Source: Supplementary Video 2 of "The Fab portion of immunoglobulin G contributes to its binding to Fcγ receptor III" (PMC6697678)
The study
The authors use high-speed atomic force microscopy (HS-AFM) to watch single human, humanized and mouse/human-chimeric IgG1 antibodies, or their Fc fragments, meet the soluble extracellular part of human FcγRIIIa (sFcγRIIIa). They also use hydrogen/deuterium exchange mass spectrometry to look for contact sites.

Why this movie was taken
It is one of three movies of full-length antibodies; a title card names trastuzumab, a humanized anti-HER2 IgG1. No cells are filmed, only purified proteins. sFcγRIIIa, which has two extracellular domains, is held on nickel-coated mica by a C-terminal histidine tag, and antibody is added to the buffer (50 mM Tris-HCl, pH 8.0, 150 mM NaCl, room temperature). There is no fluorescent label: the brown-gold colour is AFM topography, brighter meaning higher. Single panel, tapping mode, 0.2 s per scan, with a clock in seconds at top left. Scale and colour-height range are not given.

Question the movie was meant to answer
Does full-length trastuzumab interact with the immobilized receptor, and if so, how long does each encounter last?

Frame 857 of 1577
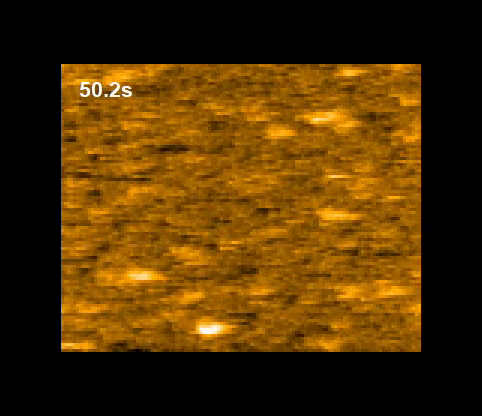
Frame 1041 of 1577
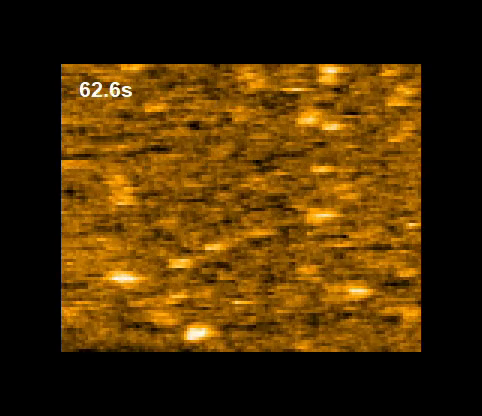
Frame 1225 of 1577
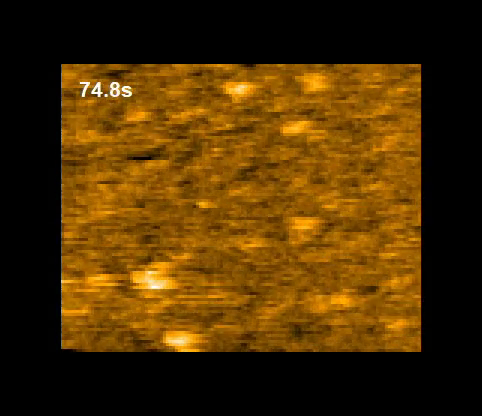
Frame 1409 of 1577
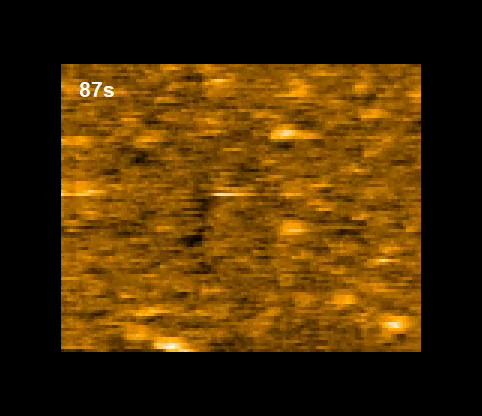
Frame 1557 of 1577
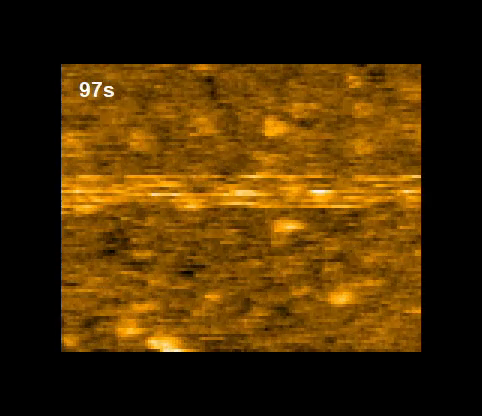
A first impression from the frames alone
Possible hand-off of a bound molecule between two neighbouring sites. At 72 s the left body is tall and only a low bump stands to its right. By 74.8 s the right site carries one of the tallest and broadest bodies, while the left site is a low trace. The notes place the rise at 72.4-72.6 s, with the left body starting to fall in the same scan. The tall state ends at 79.2-79.4 s, and the left site refills at 80.4-82.2 s. A full-length IgG with more than one receptor-contacting region could hold a second receptor before letting go of the first. That walking reading is inference: a separate release and landing, or the tip pushing the molecule, would look similar.

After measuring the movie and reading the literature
A bright body appears as its neighbour shrinks
Once in this movie a large body appeared beside an older one that shrank in the same scan, but it gained about three times what the neighbour lost, so one antibody stepping between two receptors is not shown.

First, what is missing. A hand-off needs calibrated height or volume, a valid comparison with Fc fragments, and lower receptor density. The movie gives no height scale, the other five movies cannot be tracked site by site, and low density was not filmed. The test that could be run, conservation of brightness volume, went against the claim.

The observation stands, as one event in one movie. After drift correction, the right site rises from 11 to 163 between 72.4 and 72.6 s while the left falls from 110 to 65. The left keeps falling for about a second. The tall body stays 6.8 s and leaves the low bump that was there before. The left refills 1.0 s later, 3 pixels from its original peak and with the original volume.

The hand-off is not established. The right gains 3.4 times what the left loses in both colour channels. When the right body goes, the left does not rise in that scan. Seven of nine strong landings in the movie show no strong neighbour loss within two scans. Yet two of nine do, against 0.22 expected (P 0.033). At a stricter threshold one pair remains (P 0.15), and at one-scan lag none. These thresholds were chosen after the fact.

Other measurements also speak against my ordinary reading. The left drop is the second largest in its trace. In the other movies, the highest threshold gives more rise-and-fall pairs than expected with two full-length antibodies (8 against 1.3, 4 against 0.4), and less clearly with Fc. But a middle threshold gives an excess in one Fc movie too (10 against 2.3), and image jumps produce false pairs that I did not remove. Reference body 2 also brightened at the onset.

What is seen: two brightness changes in one scan, unequal in size. What is untested: which bodies are antibody or receptor, whether matter moved between them, and by which contact.

The source paper reports antibodies visiting receptors as transient 1:1 complexes, with a mean trastuzumab dwell of 1.07 s and a tail that includes such a stay. It does not describe transfer; its Fig. 1a shows, for rituximab, a bright body next to a neighbour without comment. The nearest outside passage cites no stable two-site antigen binding above 20 nm, but the 24 nm quoted here has no scale behind it.

I commit to an ordinary landing with a separate loss beside it (65%). A transfer of one antibody is about 20%, a two-contact walking step about 7%. What is left as new is a single coincidence, so interest is low.

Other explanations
1. True transfer of one IgG, left to right, about 20% (including walking by Fc and Fab, about 7%). FOR: same-scan change; left had stood raised since about frames 690-720 (about 70 to 120) and then fell below the older level, as if a rider left; delayed refill to the same volume. AGAINST: gain/loss 3.4; no same-scan return; left stays raised about 30 s before, against 1.07 s mean dwell. Colour is auto-scaled, partly saturated, and posture can change height, so volume is not a strict exclusion. Release and rebinding inside 0.2 s would look the same as walking. A connecting shape was not identified, but gap signal was slightly higher (12.4 to 25.8 +/- 5.9) and lies at the tall body's edge, so a bridge is untested.
2. Tip pushed or dragged material right, about 8%. FOR: streaks along the fast-scan axis; displacement lies along that axis. AGAINST: volume mismatch and left residual.
3. Imaging artefact making the left look low, about 7%. FOR: reference 2 also rose in that scan; a thresholded volume of the left partly recovers while the right is still tall (red 99 to 170, green 88 to 149), although the box mean does not. AGAINST: same-row background unchanged (-30.8 to -30.0); left stays low for five scans after the tall body leaves.
4. Aggregate or contaminant rather than one IgG: included in the first explanation and not separable.

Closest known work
PMC6697678 (opened, source) is nearest: same molecules, method and event type, a transient visit to a receptor. What is left as new is one same-scan coincidence with a shrinking neighbour, cause unknown. PMC8209022 (opened, matching passage): IgG avidity versus epitope spacing; cites HS-AFM with DNA nanostructures showing no stable bivalent binding above 20 nm. Same theme, one IgG spanning two sites; differs as it is Fab and antigen. PMC6981440 (opened, matching passages): same method for C1q on IgG rings, dwell by bright spots; no transfer in the passages seen. PMC8876274 and PMC11245854: search openings only. IgG walking on antigen surfaces (Preiner and colleagues, 2014) is recalled from memory and was not found by search.

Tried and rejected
Display gain and row levelling: not the main cause, though reference 2 rose in the same scan. Palette nonlinearity: ratio 3.4 in red and green separately; saturation remains (80-101 display pixels near white per frame examined). Movie-wide time-shift test, all outcomes: low threshold, 21 pairs within 22 pixels against 11.6 (P 0.005), but 28 against 22 within 30 pixels (P 0.13); background-scaled thresholds, 135 against 112 (P 0.008), 35 against 24.4 (P 0.038), 4 against 2.6 (P 0.28), 0 against 0.14; strong events, 3 against 0.33 at two scans, 2 against 0.22 (P 0.033), 1 against 0.15 (P 0.15), 0 against 0.09 at one scan. Thresholds were searched after the fact. The detector dates the local left fall to frame 1198, two scans after the rise, so at one-scan lag this pair is not counted. Other movies at the highest threshold: IgG 8 against 1.34 and 4 against 0.41; Fc 2 against 2.16, 1 against 0.0, 3 against 1.05. This leans towards more pairs with full-length IgG, against my reading, but at a middle threshold one Fc movie also had a clear excess (other5, 10 against 2.25). Image jumps and drift also create paired rises and falls, and I did not remove them, so neither direction is proof. Positive control: the detector ranks the 1192 rise and the 1294 fall first. Not run: calibrated height, lower receptor density, a jump-corrected Fc comparison.

